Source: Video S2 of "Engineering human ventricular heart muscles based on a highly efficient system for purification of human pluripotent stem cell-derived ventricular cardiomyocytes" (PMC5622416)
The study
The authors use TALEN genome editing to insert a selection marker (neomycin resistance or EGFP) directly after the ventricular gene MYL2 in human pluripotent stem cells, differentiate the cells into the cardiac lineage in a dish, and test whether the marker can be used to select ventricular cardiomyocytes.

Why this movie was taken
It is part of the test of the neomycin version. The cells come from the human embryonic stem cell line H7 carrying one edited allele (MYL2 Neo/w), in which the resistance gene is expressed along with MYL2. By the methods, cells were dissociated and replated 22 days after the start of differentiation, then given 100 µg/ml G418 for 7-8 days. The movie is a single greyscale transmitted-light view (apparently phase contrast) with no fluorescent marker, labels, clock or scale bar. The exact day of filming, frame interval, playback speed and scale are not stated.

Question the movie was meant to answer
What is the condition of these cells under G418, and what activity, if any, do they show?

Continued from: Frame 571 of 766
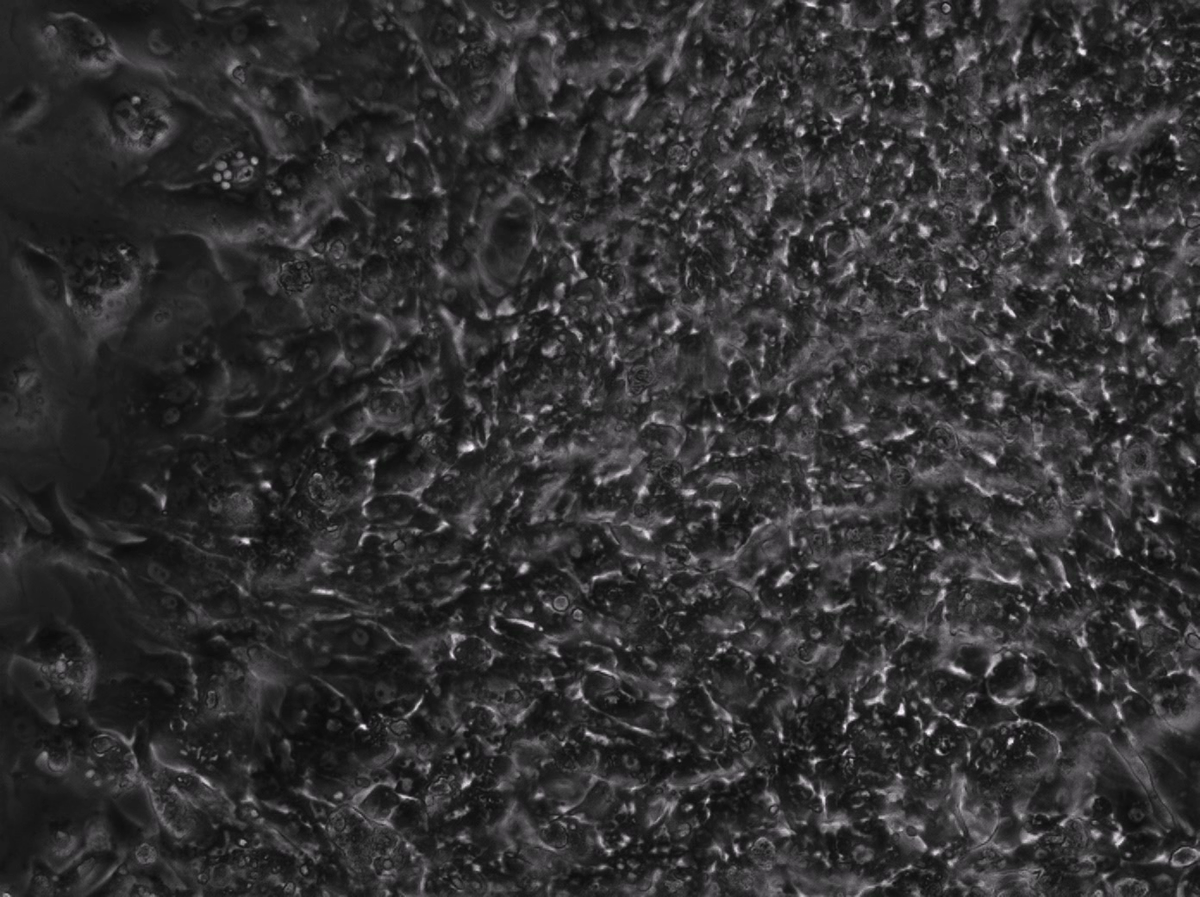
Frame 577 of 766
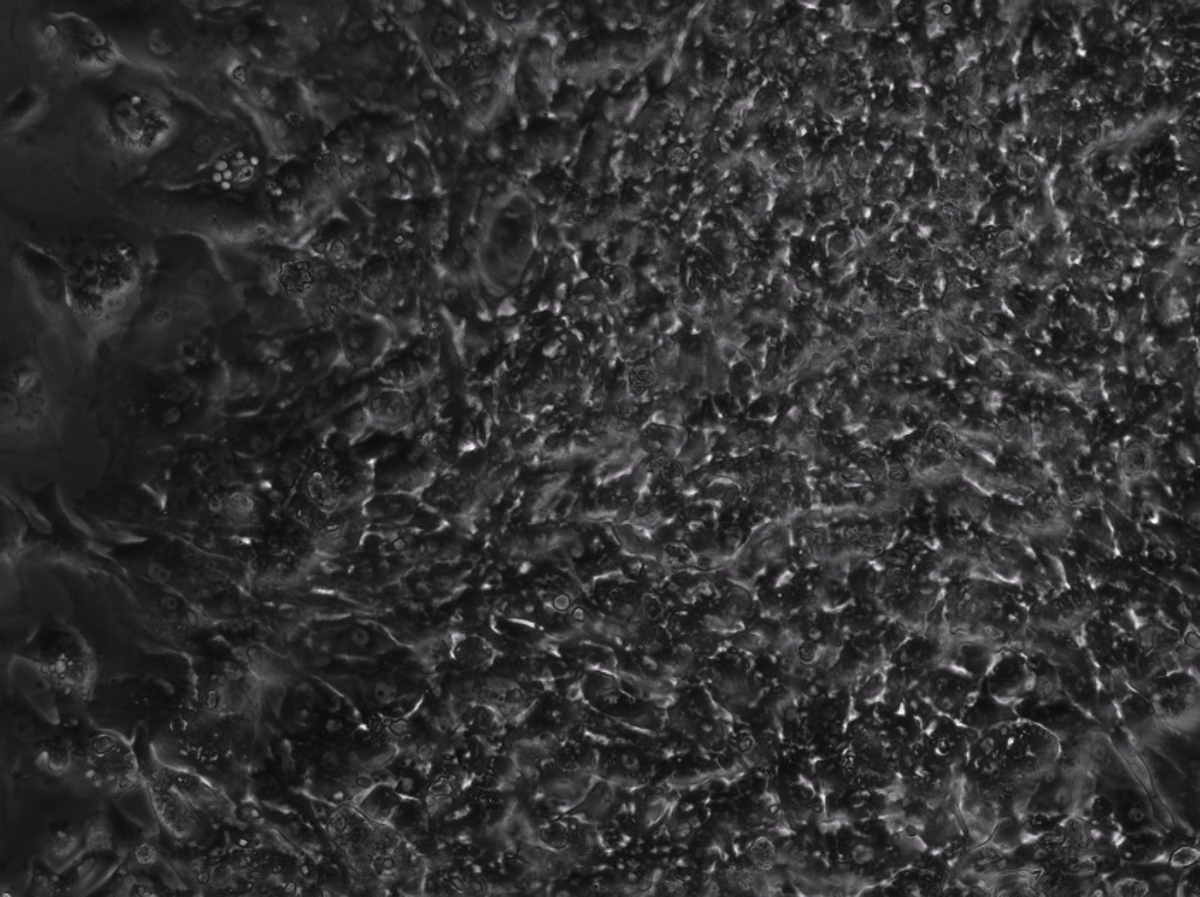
The sheet starts its fourth contraction. Movement that was barely detectable at the beginning of the interval has grown to almost half of the full pull by about frame 575. By the end, borders across the dense region have covered roughly two thirds of their way toward the common centre. The round cell is turning angular and the nearby strand is drawn with it, while the granular marginal cells hold nearly still. The movement builds over several frames in a direction seen three times before, so it is not a brief focus change.

The gaps between onsets are now about 162, 158 and 155 frames, or a little over five seconds each if playback is near real time. Pacing is slow and nearly regular, probably set by cells that depolarise gradually to threshold, fire and excite coupled neighbours. Calcium release then lets the sarcomeres shorten. The path of excitation cannot be resolved at this frame rate, and the beat reveals neither ventricular identity nor resistance.

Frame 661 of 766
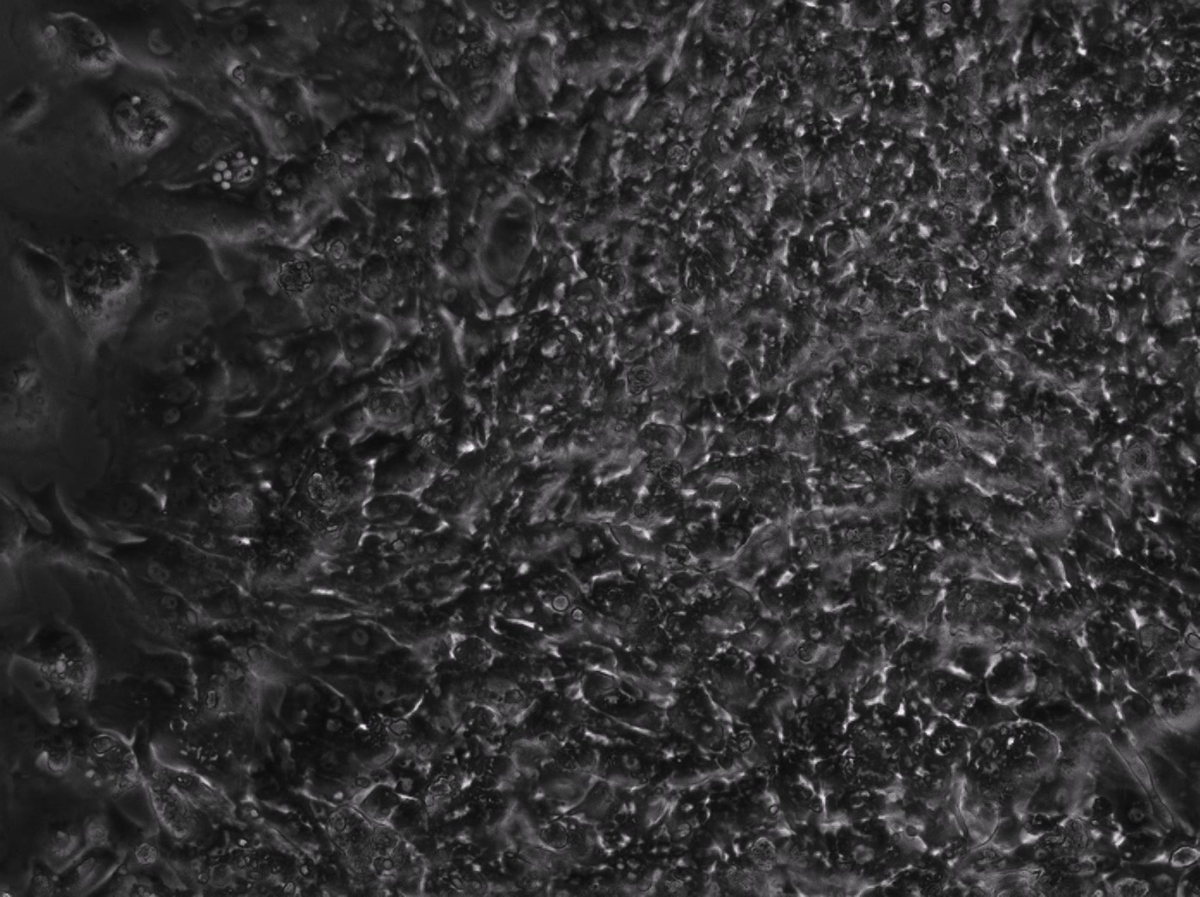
The sheet completes its fourth contraction and returns to rest. Shortening goes on to a plateau near frame 597, which holds until a little after frame 600. The dense borders then ease back through half-way near frame 615, and the core is almost home by about frame 625. The round cell passes from angular to full and smooth. The far end of the dense region again swings beyond its resting place, near frame 627, and the cells beside the sparse margin again settle last. By the end the layer is nearly still.

The myocytes have probably cleared their cytosolic calcium once more, letting cross-bridges detach while stretched adhesions and neighbours restore cell shape. The same resting shape after four beats argues against contracture or progressive loss of attachment. Working cardiomyocytes are therefore present and beating slowly, though without an untreated comparison their resistance to G418 remains an inference. At this pacing the next onset would fall near frame 735.

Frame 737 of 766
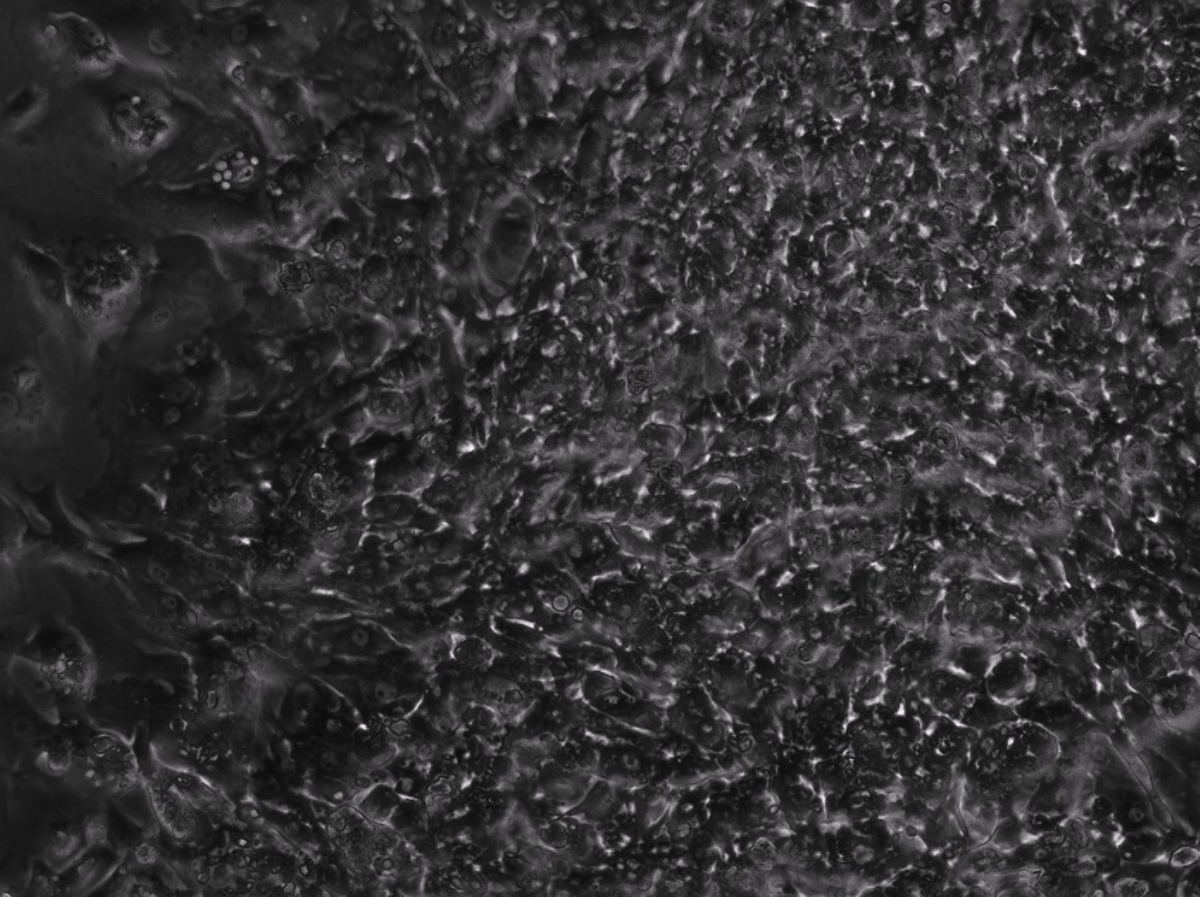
The sheet rests throughout this interval. The round cell squeezed in earlier beats keeps its full, smooth outline, the nearby strand and the borders deep in the crowd hold their relaxed spacing, and the granular marginal cells do not move. Each contraction displaces the whole dense region for 40 frames or more, so another of similar strength would not have escaped notice.

About 160 frames have passed since the fourth onset, against 155 to 162 for the earlier gaps, so the pause is about as long as expected and gives no sign that pacing is failing. The pacing cells are probably still depolarising toward threshold while the myocytes keep cytosolic calcium low. If playback is near real time, the still part of the pause is again a little over two seconds. The unchanged resting shape shows full mechanical relaxation, with no contracture in the dense region.

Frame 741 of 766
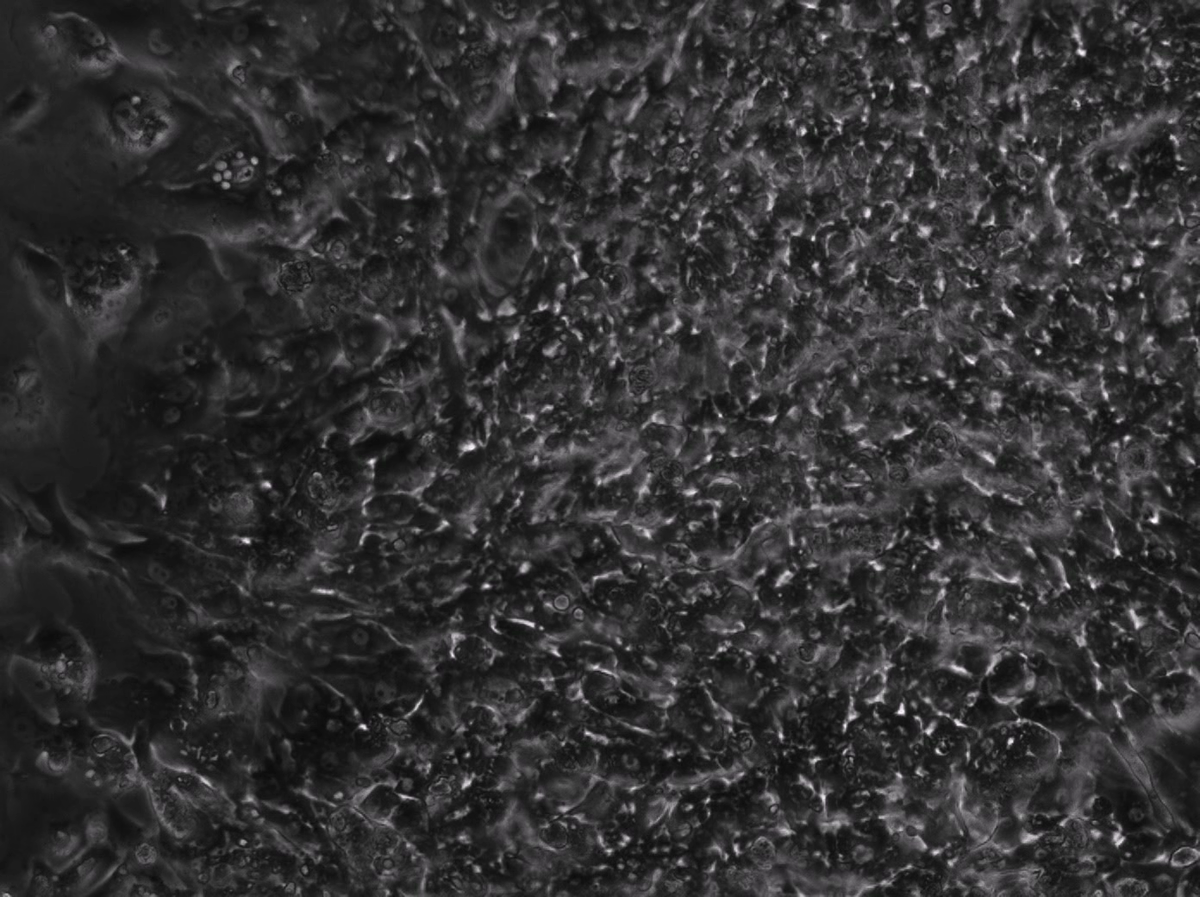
The sheet begins its fifth contraction. The myocytes are at rest as the interval opens. By frame 739 borders across the dense region have covered about a third of their path toward the common centre, and by frame 741 nearly two thirds. The nearby strand is drawn along and the round cell that is squeezed in each beat is losing its even outline. The granular marginal cells hold nearly still, which argues against stage movement. Relaxation is not yet visible.

The pacing cells have probably reached threshold again, and calcium release is letting myosin shorten the sarcomeres. Many borders shift within a few frames, which fits coupled neighbours firing almost together, though passive pulling would also spread movement.

The gaps between onsets are now about 162, 158, 155 and 165 frames, each a little over five seconds if playback is near real time. Pacing is slow and nearly regular, with no steady slowing. Continued beating shows working cardiomyocytes, not ventricular identity or proven resistance.

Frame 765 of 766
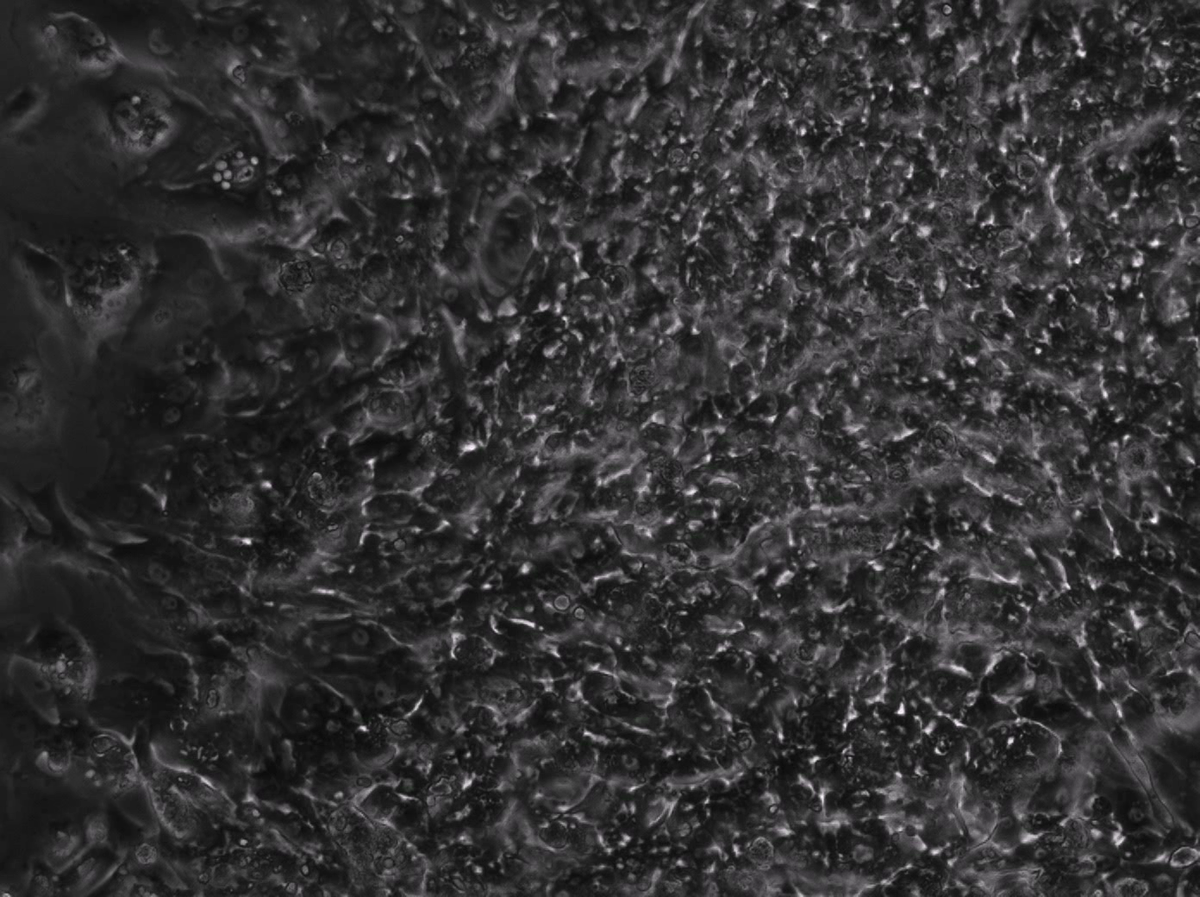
The sheet drives its fifth contraction to its peak, and the recording ends with the cells still fully contracted. Borders deep in the crowd keep moving toward their common centre for about 16 to 20 frames, ever more slowly, then level off. In the last frame the round cell is angular and the strand is drawn tight, just as at the peaks of the earlier beats. No return stroke is visible. The granular marginal cells stay nearly still.

The pull holds because calcium probably remains high enough to keep cross-bridges cycling, while stiff adhesions and neighbours limit shortening to about one percent. Earlier beats held this plateau for around ten frames or more before letting go, so relaxation would be due just after the film stops.

Five similar contractions, about 160 frames apart, show that under G418 this attached sheet contains working cardiomyocytes, probably electrically coupled. That fits survival of MYL2-expressing cells. The movie cannot confirm it, because it shows neither MYL2 nor an unedited, drug-treated control, and the cells that stay still may be non-myocytes not yet killed.

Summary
Under G418, cells with an active MYL2 gene should also make the resistance enzyme and survive. Myocytes among them can then be recognised by their work: an action potential releases calcium, sarcomeres shorten, and relaxation follows as calcium is cleared. The calcium steps are known from other work, not seen here.

The dense, attached sheet beat five times, starting near frames 97, 259, 416, 571 and 738. The gaps, about 162, 158, 155 and 165 frames, are nearly equal, a little over five seconds if playback is near real time. The recording probably opens in the tail of an earlier beat, because the first frames show the same settling that ends every later one. In each beat, borders were drawn toward a common zone in the middle of the dense region within about ten frames, reached a plateau of about one percent shortening, and then let go over about 15 frames. The squeeze lasted about 40 frames at half height. The first four beats returned to the same resting shape; the film stops at the peak of the fifth. The far granular cells at the margin barely moved. No attached cell was seen to let go, although one blurred round body, probably a loose cell or debris, drifted slowly over the margin.

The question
The movie answers partly. The cells are mostly attached in a crowded sheet without visible mass death, and the dense part beats slowly and regularly. The clearest evidence is the contraction and recovery at frames 97–191, repeated at 257–350, 415–510 and 571–661, with a fifth contraction from 738. Frames 85, 405 and 561 show the shared relaxed shape, and frames 121, 281 and 765 the shared contracted one.

Working cardiomyocytes are therefore very likely present under G418, which fits survival of MYL2-expressing cells. In mouse stem-cell cultures, a resistance gene driven by a cardiac promoter and G418 did enrich cardiomyocytes (PMC4482509). The movie cannot show that these cells are ventricular, pure or resistant, because it has no MYL2 readout, viability stain, earlier view of the field or unedited treated control. Exact filming day and true beat rate are also unknown.

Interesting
1. The beat is slow and long. If playback is near real time it is about 0.19 per second, with a squeeze of about 1.4 seconds. Single human embryonic stem-cell cardiomyocytes beat about once per second, with a half-height duration of about 0.2 seconds (PMC3356329). Cooling during filming is one candidate, since such cells slowed from 1.3 to 0.5 beats per second between 36 and 24 °C in one preparation (PMC10098744). Slowed playback, loss of fast pacemaker-like cells or drug stress are others. The regularity is certain, the cause unknown. Temperature-controlled recordings with known frame rate, with and without G418, would separate them.

2. Spread, granular, vacuolated cells persist at the margin without contracting, while cells between them and the sheet are tugged slightly. The granular cells could be non-myocytes not yet killed, resistant non-myocytes, or myocytes too weakly contractile to move. Their stillness is fairly certain, their identity unknown. Staining for MYL2, troponin T, a fibroblast marker and a death marker, after longer selection, would separate these.

3. Shortening starts almost together across the dense region, but release does not. In every completed beat the end farthest from the sparse margin lets go first and is carried past its resting place, while cells near the margin follow a few frames late on the way in and release last. The order is certain, the cause open: differences in calcium clearance, travelling excitation, viscous passive tissue, or contracting cells outside the view. Near-simultaneous onset suggests electrical coupling but does not prove it, because strong cells could tow the rest. Fast calcium or voltage imaging over a wider field, with a gap-junction blocker and connexin-43 staining, would distinguish them.

